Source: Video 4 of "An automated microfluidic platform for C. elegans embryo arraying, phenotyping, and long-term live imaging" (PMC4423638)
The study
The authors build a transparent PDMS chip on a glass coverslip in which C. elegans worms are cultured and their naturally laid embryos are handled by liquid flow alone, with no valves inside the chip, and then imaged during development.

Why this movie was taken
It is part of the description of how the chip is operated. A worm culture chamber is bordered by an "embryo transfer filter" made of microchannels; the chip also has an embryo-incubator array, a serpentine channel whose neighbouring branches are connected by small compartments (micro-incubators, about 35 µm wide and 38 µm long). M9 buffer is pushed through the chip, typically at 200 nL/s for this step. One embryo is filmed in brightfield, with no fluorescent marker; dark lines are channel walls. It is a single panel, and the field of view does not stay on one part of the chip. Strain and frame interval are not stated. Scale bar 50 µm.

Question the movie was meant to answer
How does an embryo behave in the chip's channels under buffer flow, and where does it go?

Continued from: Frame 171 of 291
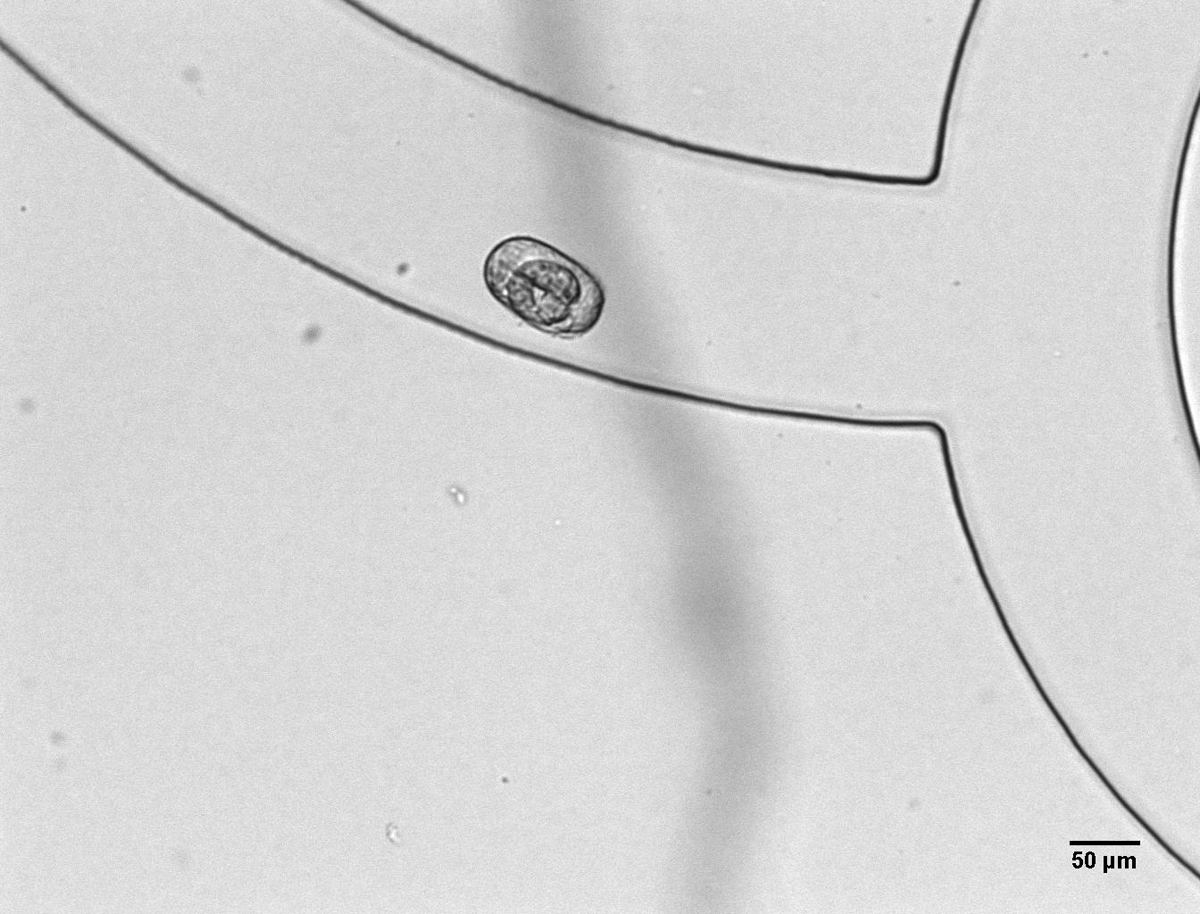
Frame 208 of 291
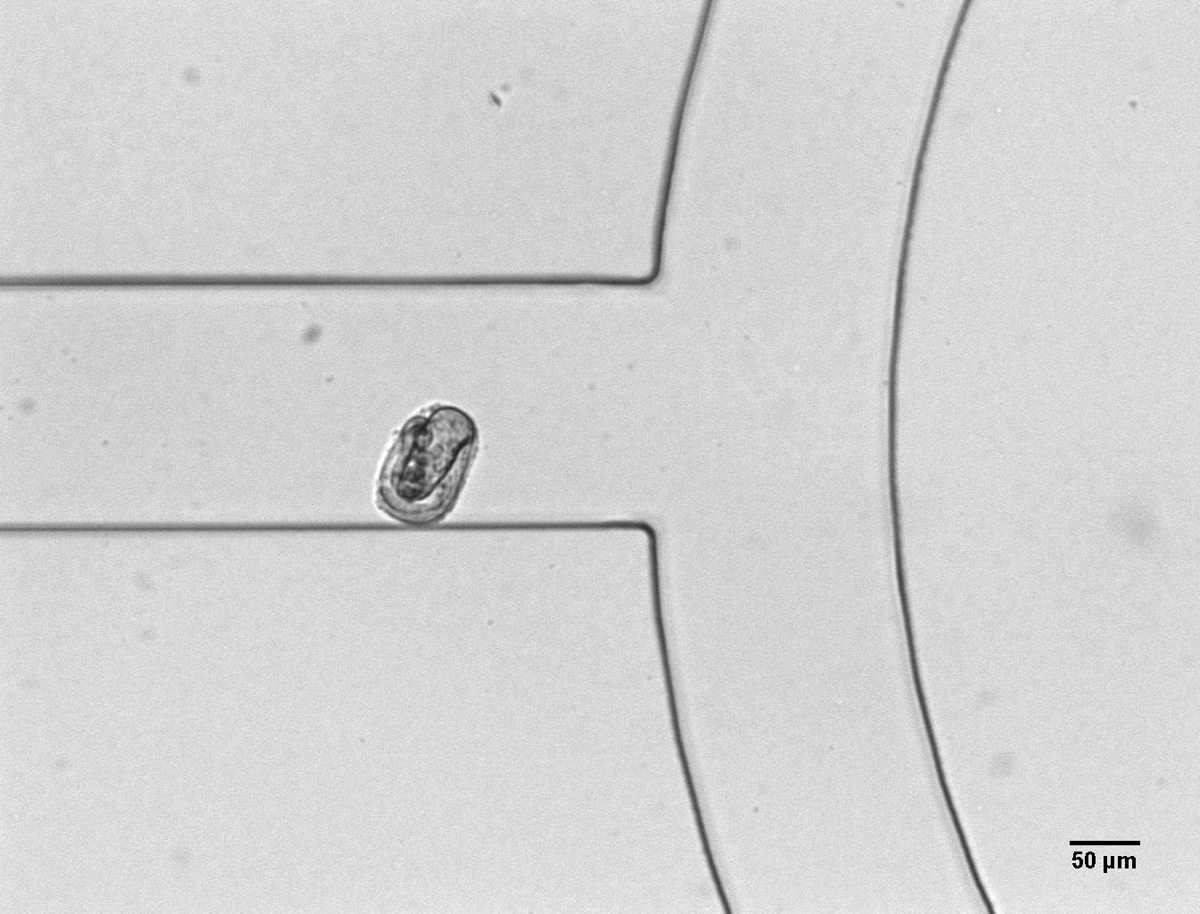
M9 flow carries the embryo along the whole of the next curved arm and into a third junction, repeating the earlier pattern and strengthening the idea of a converging network. The embryo averages about 0.4 egg length per frame along the arm, covering over ten egg lengths, and moves somewhat faster around the corner.

It stays near the outer wall throughout, then enters the new channel beside the same wall, one end touching it. Flow in such narrow channels is normally laminar, so the embryo probably keeps to its own streamline rather than mixing back to the midline.

It tumbles end over end the whole way, always in the same direction, making about one and three-quarter turns, unlike its steadiness near midchannel. The sense is that expected from wall shear: the end nearer the wall lags while the far end is swept ahead, so each end leads in turn.

The body shows loops, then lengthwise limbs, fitting an elongated embryo viewed from changing sides; twitching cannot be separated out. The shell stays oval despite wall contact, and nothing captures it.

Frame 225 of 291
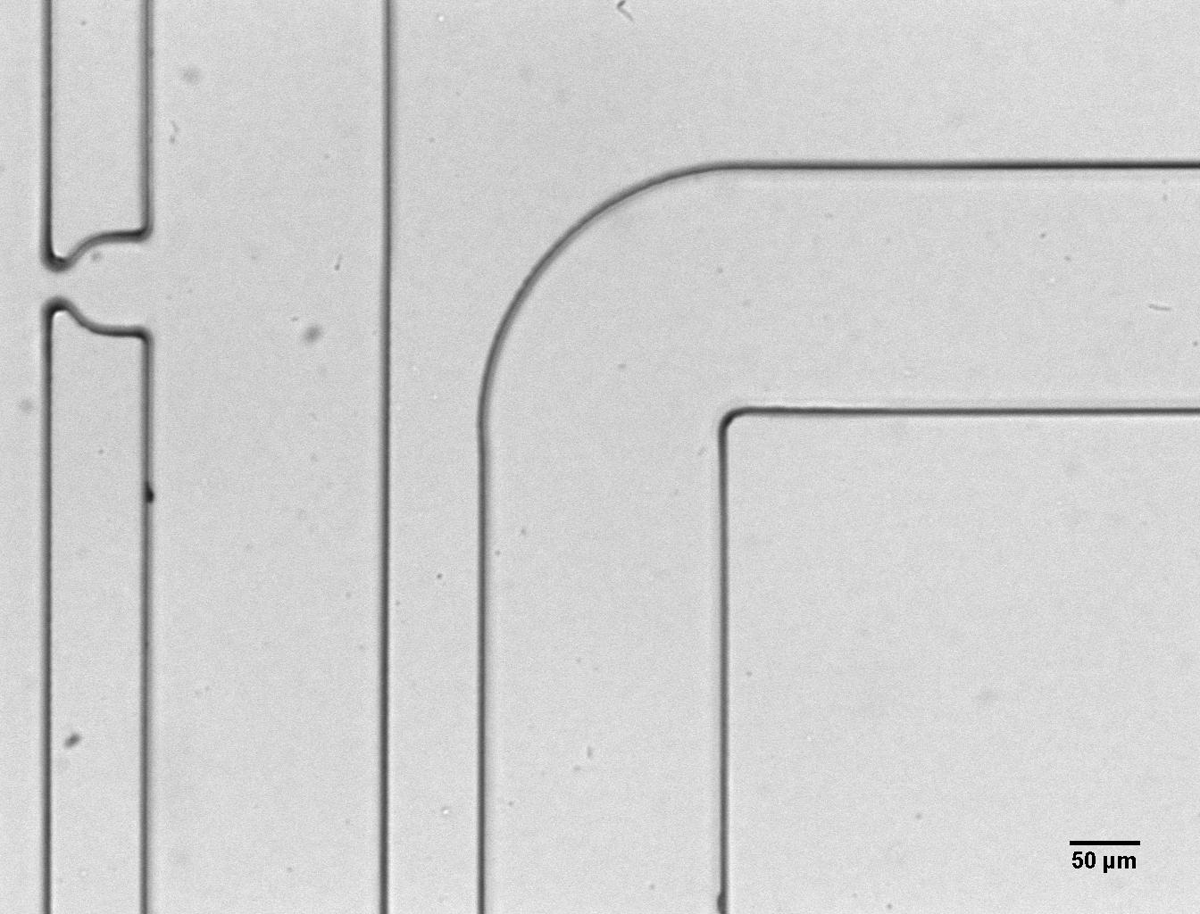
M9 flow carries the embryo out of the collecting network, around a right-angle bend and into a channel running alongside what are probably the incubator branches. It covers roughly 0.5–0.8 egg length per frame up to the bend, faster than in the previous arm, supporting the idea that streams merged at the junction. It reaches up to about 1.1 just past the corner, probably because it has left the slow fluid beside the inner wall. Along that wall it makes about one more full turn in the same direction as before, steeply across the channel, lengthwise, then across again with one end against the corner; past the corner, clear of the wall, it settles along the channel.

The body profile changes during tumbling, then holds briefly as two parallel limbs with a third curving around the shell's end. This fits a folded late embryo seen from changing sides, and twitching cannot be judged while it tumbles.

The embryo outruns the view, which moves to an empty compartment. If this is a micro-incubator, its stated size makes the scale bar about twofold wrong and the egg a normal ~48 by 30 µm. Its narrow neck should pass fluid but stop such an egg; no capture is seen yet.

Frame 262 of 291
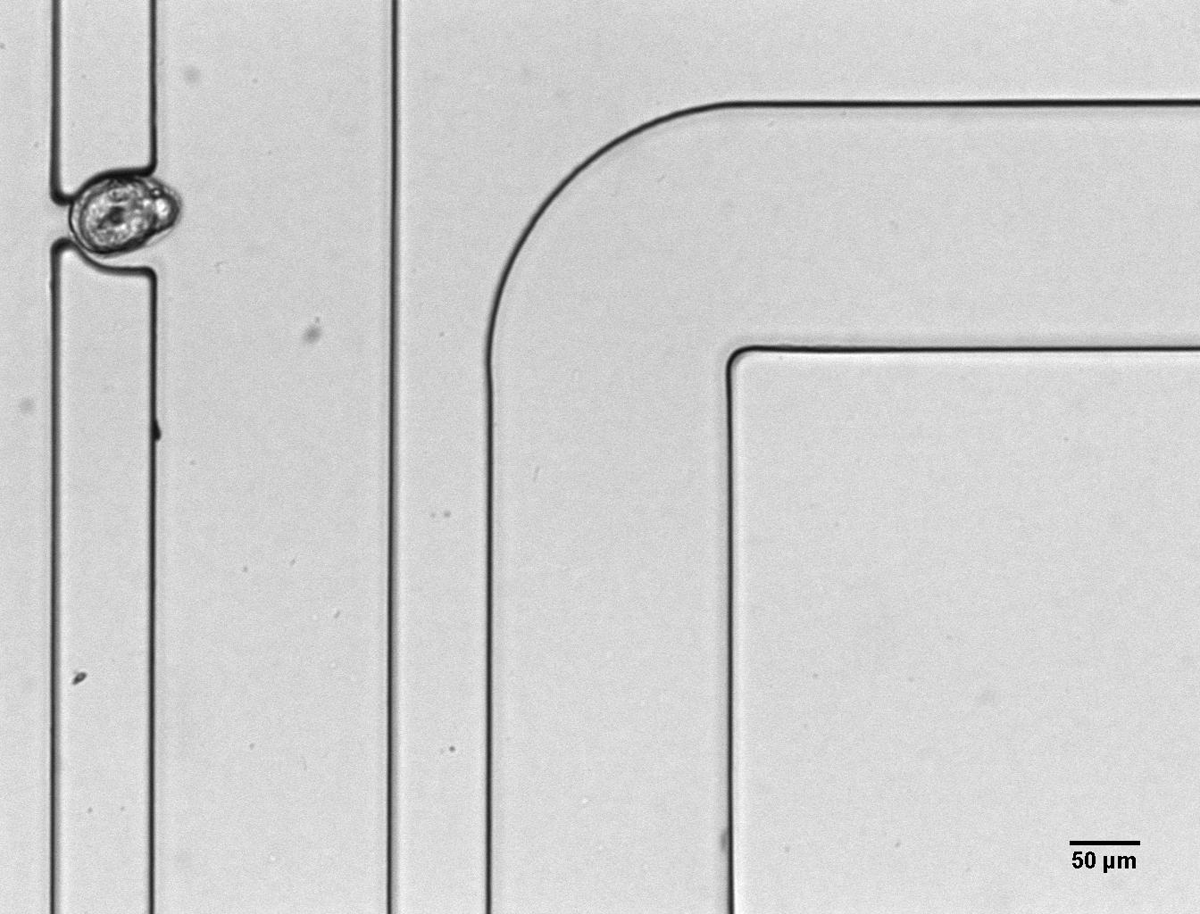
M9 flow has now delivered the embryo into the empty micro-incubator and holds it there. The embryo comes up the wide branch close to the compartment-side wall, long axis nearly along the channel, then covers about five egg lengths and turns across the branch within seven frames. Lower pressure in the neighbouring branch probably draws near-wall fluid through the compartment's neck, so the embryo's wall-hugging path would favour capture.

One end is lodged against the neck, which is narrower than the egg, while the other protrudes slightly into the branch. The shell remains in place without squeezing through. The embryo probably blocks much of the cross-flow, whose pressure pins it, so later eggs should tend to pass by. The snug fit supports the scale-bar correction. The egg looks shorter than before, probably because it is tilted rather than compressed.

Once it is held and in focus, the dark internal folds still rearrange modestly within a steady outline. With bulk rolling now restricted, twitching becomes more plausible, though slight rocking or refocusing could contribute.

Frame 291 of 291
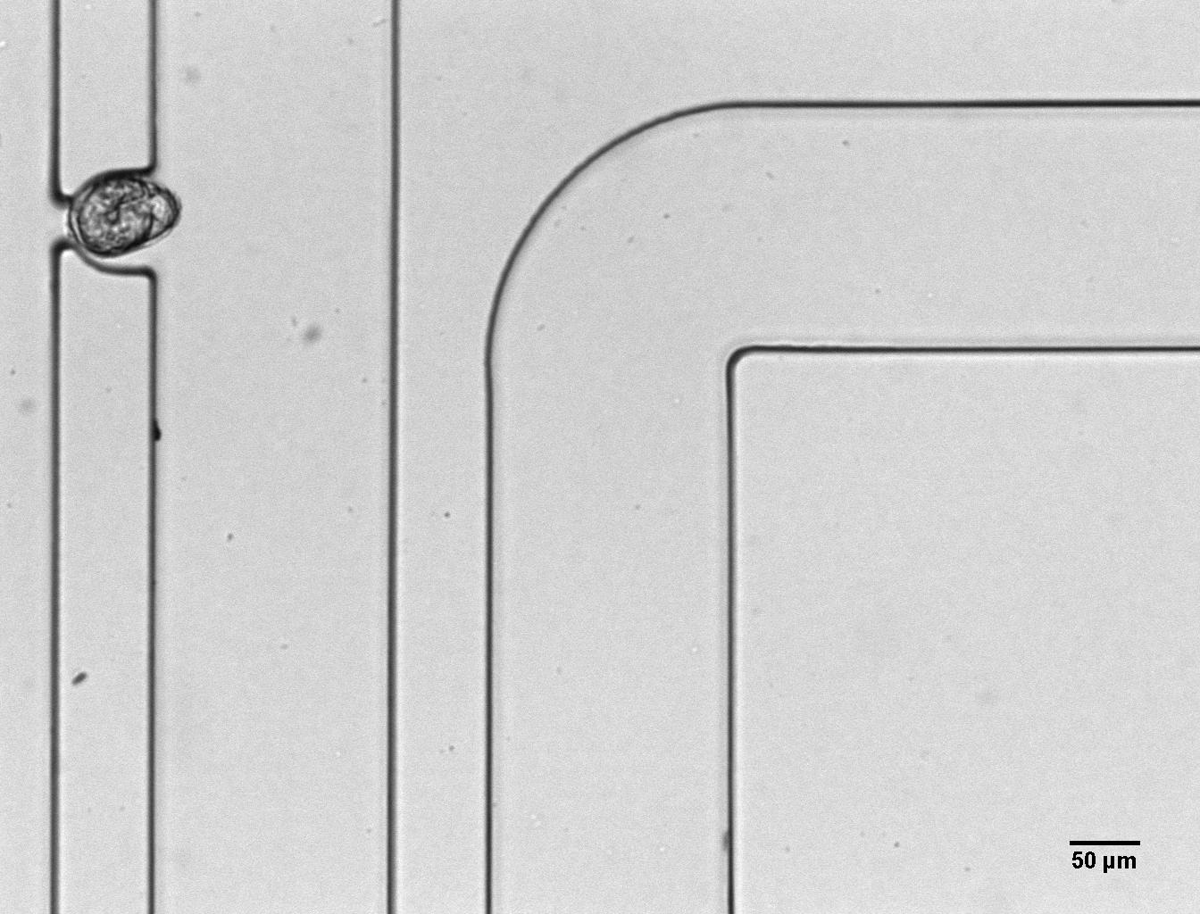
The embryo stays parked in its micro-incubator: the shell does not slide, turn or squeeze into the neck, while M9 keeps moving. A clump of suspended debris rounds the bend in the supply channel at roughly 0.5–0.8 egg length per frame, a little slower than the embryo passed there, and fine particles keep changing place in the branch beside it. The hold therefore withstands continuing flow rather than reflecting a stopped pump, and the occupied compartment leaves the main stream open, probably because most M9 always follows the serpentine rather than the neck.

Inside the steady shell the embryo is moving. The view is refocused twice early in this interval, which accounts for part of the change from a dark central spot to fine granular texture and curved body boundaries. Between and after those steps the walls stay unchanged, and the free end of the shell, with its small bead of debris, holds within about 0.3 µm, yet the folds inside go on shifting, gradually and by up to about a micrometre. Rolling, rocking and refocusing would not do this, so the body itself is active. In other embryos muscle starts contracting at about the 1.7-fold stage (PMC11189629), so muscle contraction is the likely source here, although no muscle marker reports it. The shell remains intact and no hatching occurs, so flow has carried a living, folded late embryo to a stable imaging position without visible damage; later viability is not tested here.

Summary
A late *C. elegans* embryo, already elongated and folded, travels as passive cargo inside an intact eggshell; M9 flow, egg shape and wall contact set its path. Times are frame numbers because the interval is not stated.

From frames 1 to 112 the embryo slips off a pillar corner just downstream of the transfer filter and turns as it follows the wall. It nearly stalls where two arms join, then accelerates about sixfold through their shared outlet (about 112–129). It follows midchannel with little turning (129–150), then passes two more junctions (by 171 and 208), tumbling end over end in one direction near walls: about one and three-quarter turns from 171 to 208 and one more around a right-angle bend (208–219). Its pace rises from about 0.05 to 0.2, 0.35–0.4 and then 0.5–1.1 egg lengths per frame, probably because streams merge. It reappears at 242, turns into a side compartment, lodges against the narrow neck by about 250 and stays through 291, while debris shows that M9 still flows.

The shell never visibly deforms. Many changes in body profile during tumbling fit a changing view. Once the egg is held, however, the folds keep shifting while shell, walls and focus are fixed, so the embryo moves by itself inside the shell, probably by muscle contraction.

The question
The movie answers this clearly for one embryo: M9 carries it without visible active propulsion through converging channels and into a micro-incubator. The same filter, converging tree, bend and compartments appear in other movies of the paper, which place the start just beside the worm chamber's filter and the end in the first incubator of the array. Frames 1–225 show transport, with strong turning near walls and steadier orientation at midchannel. Frames 242–250 show arrival and capture; 250–291 show stable holding during continuing flow.

The mechanism is only partly answered. Cross-flow through the neck probably draws the embryo in and pins it, but neither flow nor pressure is measured. The movie cannot give capture efficiency, real speeds or later viability, and the scale bar appears about twofold wrong: the compartment's stated length makes the egg about 47 µm long.

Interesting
1. The embryo is already folded (clearest at 75–208), whereas freshly laid embryos are normally at about gastrulation, several hours earlier (PMC7196560). It may have developed for hours in the chip or been retained in the mother. The stage is fairly certain, the cause unknown. Filming from laying to transfer would distinguish these, with well-fed, unconfined mothers as controls.

2. The body moves inside a motionless shell (clearest at 261–270 and 277–291), and probably also earlier while a debris mark on the shell held its place (104–110, 134–148). Movement is fairly certain while the egg is held and likely before; that muscle causes it is inferred from the stage. It would mean that muscle still works after transport. Fixed-focus imaging of a muscle marker could test it, using a paralysed mutant and a pre-muscle embryo in the same trap as controls.

3. The shell keeps its outline through wall contact and pinning, suggesting that it shields the embryo from these loads; in other work its chitin layer provides most of its strength (PMC7196560). Confidence is moderate for the shape, low for protection. Raising flow stepwise while comparing normal eggs with eggs whose chitin was digested after laying, with a permeability dye and hatching counts, would test this. Eggs made without chitin would not serve, because they fail to divide (PMC5603424).

